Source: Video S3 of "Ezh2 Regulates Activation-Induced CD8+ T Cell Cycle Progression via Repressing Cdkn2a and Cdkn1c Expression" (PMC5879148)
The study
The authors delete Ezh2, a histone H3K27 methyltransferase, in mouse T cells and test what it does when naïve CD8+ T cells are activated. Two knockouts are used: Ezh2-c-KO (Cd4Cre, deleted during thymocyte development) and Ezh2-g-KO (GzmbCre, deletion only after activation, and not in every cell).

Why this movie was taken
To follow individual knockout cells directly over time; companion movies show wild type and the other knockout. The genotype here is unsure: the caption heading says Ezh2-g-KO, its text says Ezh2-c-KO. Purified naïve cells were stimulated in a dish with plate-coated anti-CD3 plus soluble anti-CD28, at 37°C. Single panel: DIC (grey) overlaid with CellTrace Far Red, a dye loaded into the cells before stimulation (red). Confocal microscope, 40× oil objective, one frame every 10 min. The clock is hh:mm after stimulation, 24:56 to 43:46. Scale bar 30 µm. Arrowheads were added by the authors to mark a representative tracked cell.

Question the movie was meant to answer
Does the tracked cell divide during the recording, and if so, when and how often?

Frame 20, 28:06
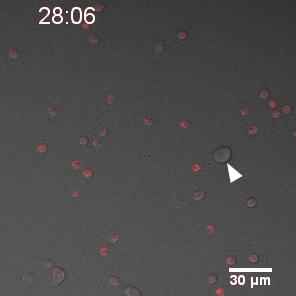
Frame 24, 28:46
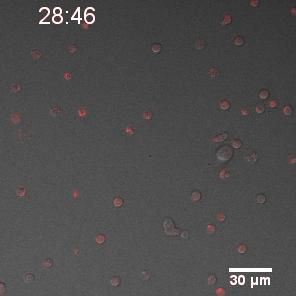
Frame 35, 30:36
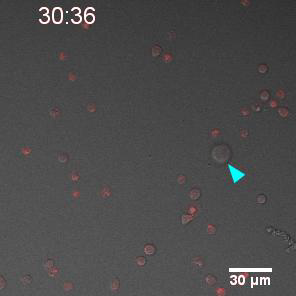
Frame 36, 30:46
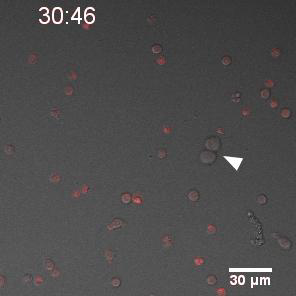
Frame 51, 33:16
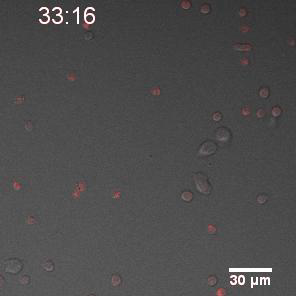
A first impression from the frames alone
Unrelated loose objects share the direction in which the 'mover' later travels, so a slow current could have carried it. Seen: an unlabelled granular rod (30:36 to 32:26) crosses in one sustained direction at very roughly 1.5 to 2 µm/min, turning as it goes. What looks like one dye-rich granular clump (32:26 to 32:56) goes the same general way at roughly 3 to 4 µm/min. The visiting blast near 30:00, the travelling sister (36:46 to 37:26) and the dye-poor pair near 42:46 also head broadly this way, at about 4 to 6 µm/min. Inference: the rod and clump are unlikely to crawl, so they act as flow tracers. Small cells with no shared step between frames may be different individuals replacing one another. This weakens the notes' preference for crawling. The sisters would then differ mainly in adhesion: one detached, drifted and stuck again.

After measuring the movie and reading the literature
Many loose T cells drift the same way
In this 19-hour movie about three quarters of the loose objects that could be followed, mostly small T cells, creep in one direction, so a daughter cell that later travels that way may have been carried at least part of the distance, although whether she drifted or crawled was not settled.

What could not be settled comes first. Frames are ten minutes apart and there are no beads, so the movie cannot show whether the travelling sister drifted or crawled. A search for all loose large dye-poor cells gave only three tracks, one of them with the drift. That does not support extending the drift to large cells as a group.

What is seen is a drift of the small and medium loose objects. Of 54 tracks followed over four frames, 40 run within 45 degrees of one direction, left and slightly up; shuffled movies give 0 to 6. The displacement of the whole set peaks at about 1.85 µm/min, doubles and triples at twenty and thirty minutes, and reverses with time. Fixed features shift by less than a pixel. The peak is present in all five time windows, though single tracks are few or mixed in the middle of the movie, 4 of 8 when the sister travelled.

The first reader's tracers hold up as measurements. The granular rod moves at 1.7 µm/min and the red clump at 3.7, both about 25 degrees above left. They are two objects, judged inert by eye, and the clump has three positions. They are why I prefer passive transport to collective crawling. The cause, whether convection, tilt or stage jolts, is untested.

The refutation offered in the finding did not occur: two small cells I linked by hand near the sister moved the same way. Her path agrees within about 25 degrees, a visitor at 30:00 moved equally fast, and one of the pair is blurred just before departure. Against pure drift, her fastest steps are two to three times the small-cell drift, and she is kidney-shaped in one frame. I put a contribution from drift at 65% and drift alone at 40%. That the sisters differ mainly in adhesion rests on one pair.

Wild type shows a leftward peak and 16 of 24 tracks in the sector, but its longer lags do not scale cleanly. Video 2 shows 7 of 22 and no leftward excess; a weak drift there could be missed. Three movies cannot separate genotype from position or session.

The paper calls the cells highly motile and tracked them by hand; I found no mention of flow in the passages read. Figure 8A takes its Ezh2-g-KO second division from the traveller, so that lineage link runs through the drift. The other sister, by the authors' yellow arrowhead, was about to divide at 41:36, about an hour later, so the timing would change little (inference).

Floating of suspension cells in imaging dishes is known. This is a measured instance and a caution.

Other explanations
Stage or registration drift: against, fixed features move under 1 px. Under 2%.
Replacement of individuals: cannot give lag scaling and 40 of 54 tracks for the population; still possible for single long links such as the sister's, about 10% for her.
Collective directed crawling: against, rod and clump (n = 2) share the direction; for, nobody has shown the small cells are passive. About 8% for the population.
Sister crawled independently and the agreement is chance: for, speed, shape, unselected large cells; about 25%.
Sister drift plus crawling: consistent with speed and shape; about 25%.
Active steering by flow (abstracts): flow itself not measured; under 5%.

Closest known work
PMC6706139, opened, nearest: Jurkat suspension cells float through an ibidi dish during confocal imaging unless held under agarose. Same: non-adherent lymphoid cells move passively in live imaging. Left as new: only a measured steady common direction in one published movie, and that a tracked lineage passes through it.
PMC3464457, opened: NK-cell migration in microwells; no passive drift in passages found.
Abstracts only: PMC11355451 (stage drift, a different fault); PMC6527389 and PMC10651737 (T cells migrating upstream in applied flow); PMC3880260 (lymphocyte lineage tracking).
PMC5879148, the source, opened.

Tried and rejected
Against or uninformative: unselected large dye-poor cells, 1 of 3 tracks with the drift (its displacement peak was a sparse-data artefact). Large area class shows no faster peak, but contains doublets, and automatic diameters failed, so no size-speed law is claimed. Four-frame tracks: 1 in frames 33-52, 1 of 3 in 53-70, 4 of 8 in 71-80. WT lag 2 does not scale. Video 2 spike-in only weakly visible. Frame-by-frame phase correlation gave spikes, many at arrowhead frames; block averages of fixed features were used instead. My earlier wording 'almost everything not stuck' was too wide and is withdrawn.

